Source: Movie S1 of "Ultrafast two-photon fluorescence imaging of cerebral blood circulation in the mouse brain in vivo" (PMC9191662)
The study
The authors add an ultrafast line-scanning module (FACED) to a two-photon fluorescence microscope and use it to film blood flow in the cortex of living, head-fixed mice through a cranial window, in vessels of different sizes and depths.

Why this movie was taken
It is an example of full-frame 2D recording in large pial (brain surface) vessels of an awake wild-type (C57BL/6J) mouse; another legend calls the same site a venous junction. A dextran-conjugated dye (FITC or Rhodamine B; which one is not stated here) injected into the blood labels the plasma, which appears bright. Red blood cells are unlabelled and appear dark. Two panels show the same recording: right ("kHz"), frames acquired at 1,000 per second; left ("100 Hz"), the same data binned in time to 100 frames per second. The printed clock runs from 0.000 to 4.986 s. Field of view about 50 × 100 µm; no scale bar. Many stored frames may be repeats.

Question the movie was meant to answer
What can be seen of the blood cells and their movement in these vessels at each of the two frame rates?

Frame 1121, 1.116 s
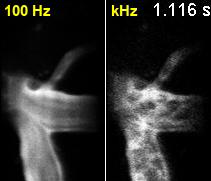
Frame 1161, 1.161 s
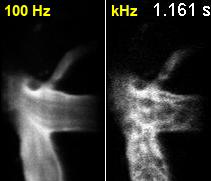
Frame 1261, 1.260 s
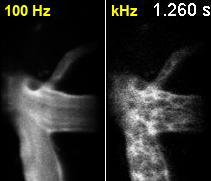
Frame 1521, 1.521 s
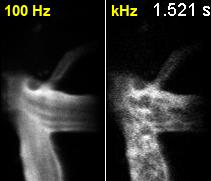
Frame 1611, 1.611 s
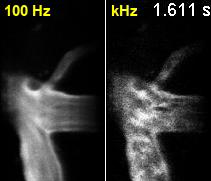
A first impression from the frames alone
Two wall plasma layers leave their walls and persist as a plasma-rich sheet between the merging streams. Seen: the averaged panel shows a bright line from the inner corner in most samples (wedge at 1.161 s, sharp at 2.061 and 2.691 s, forked at 4.662 s). The earlier notes measured wall-layer brightness leading the seam by about 9 ms, and flow on the seam running parallel to it. Inference: near-wall plasma becomes an internal red-cell-poor sheet, so blood from two drainage territories can stay unmixed downstream. Cell-poor zones behind a confluence apex are expected from suspension flow. Watching one be fed and broken in an awake brain venule is less ordinary, and it could matter for platelet and leukocyte position and for oxygen readings taken downstream of junctions.

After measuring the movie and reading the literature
Plasma-rich seam between two merging brain vein streams
Where two small surface brain veins join in an awake mouse, a thin red-cell-poor seam starts at the inner corner, stays in one place to the edge of the usable view, and carries a pattern traceable to blood flowing close to both meeting walls.

Two small veins meet on the surface of an awake mouse's brain. From the inner corner where their walls join, a bright line runs obliquely into the merged stream. The first reader proposed that plasma from the two wall layers is released as a sheet between the streams.

What cannot be tested comes first. There is one optical plane, so a sheet is inferred from a line. Nothing is known beyond about 24 µm, and platelets, leukocytes and oxygen were not measured.

The line is real. Across 500 distinct 10 ms bins it holds position to within 0.5-0.95 µm. Beyond 5 µm from the corner it is brighter than its flanks in 94-100% of bins, while parallel lines are not. Its variation at 1 kHz is 12-21%, against 24-30% on both sides over the first 18 µm. It is cell-poor, not empty. Closer than 5 µm it is still two limbs and the contrast test fails.

A wall fold would be still. Here texture moves along the line at about 2.9 mm/s. Movie S9 is the same recording, giving 2 ms sampling. I asked where the brightness at each seam point had been 4-8 ms earlier. At 9 of 10 points it came from both tributaries; at points beside the seam this held for 2 of 40. The tenth point, about 20 µm out, failed, and the first half of the data alone gave 5 of 10. Blur across a thin boundary could by itself mix two sources, so tracing shows where the streams meet, and plasma enrichment rests on brightness and low variation.

The wall layers do contribute: strips 0.8 µm from the wall predict the seam in 4 of 4 tests (r 0.16-0.21), but lanes 3-4 µm in predict it better (0.20-0.34). The sources are near-wall lanes, not the outermost layer alone. Intermittent feeding and breaking is not supported, and the 9 ms lead is travel time.

A second junction, S8, gives 8 of 8 points from both branches; near controls give 3 of 8 and farther ones 0 of 8. S10 is marginal (2 of 6) and S11 negative (0 of 3). The count is two of four junctions, and no general rule is claimed.

The source prints the seam in Fig. 3A without comment and mentions only depleted layers next to walls. The physics is known from simulation and microchannels. Living venules with two-sided tracing are a new case of a known kind.

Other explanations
1. Wall fold, tissue edge or static glow (about 4%). For: stationary line; raw SD is below both flanks at only 4 of 10 points. Against: texture moves at 2.9 mm/s and traces to both branches at 9 of 10 points. No z-stack exists.
2. Instrument stripe or scaling (<2%). Column stripes exist but are vertical; the seam is oblique, unsaturated, and in both panels and S9.
3. Focus or lumen thickness (about 4% as sole cause; may add to contrast downstream where the left side dims). Against: low CV begins at the corner, and two-branch origin is not a focus effect.
4. Two-branch origin created by blur across the boundary: any thin boundary between two streams would correlate with both. For: this explains part of (a) even without plasma enrichment. Against as full explanation: the seam is also brighter and less variable than both sides, and wall strips predict it. So tracing shows where streams meet; enrichment rests on brightness and CV.
5. Special time-varying feeding (about 10% as an extra): variability equals controls, no 10 ms memory.
6. Shared pulsation: slow trends removed, correlations local; core strip at most 0.11 at 10 µm.

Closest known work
Nearest, PMC6941945 (opened): in vitro microchannel network; two-peaked red-cell profile after converging branches from lack of mixing, citing earlier work (its refs 3, 29, 34, not opened) that found a cell-depleted layer in the CENTRE of a channel after a confluence. Same phenomenon; differs in being 10 µm artificial channels with no tracing of origin.
PMC4735796 (opened): 2D simulation; cell-free region at the tip of a converging bifurcation, shrinking as hematocrit rises.
PMC8002955 (opened): method for cell-free-layer thickness in a channel with a confluence.
PMC6503071 (opened): 3D red-cell simulation of venular convergences; wall stress, depletion out of plane.
PMC9191662 (source): wall layers only.
Left as new: origin traced to both tributaries at 2 ms in living pial venules, clear at 2 junctions. Searches covered only open titles and abstracts, so closed intravital work may exist.

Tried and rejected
1. Wedge, sharp and forked looks as events: variability equals control lines, no 10 ms memory.
2. The 10 ms-bin lag alone: cannot separate mechanisms, and the trunk lead fails at 15 µm.
3. S11 long low-variation line (about 70 µm): 3 of 3 test points (2 on this line, 1 on a second line) have a single lineage; column stripe possible.
4. S10 apex: 2 of 6 points pass, barely (0.33-0.34 against nulls 0.29-0.32); inconclusive.
5. S8: brightness excess only 0-11% and 3 of 8 near controls also pass, so the seam there is less sharp.
6. First-half S9 data: only 5 of 10 pass.
7. One early control (side core) reached r=0.193 at 2 ms against null 0.177, at a far-off site near the opposite wall; read as noise.
8. One source-map run failed on a syntax error.

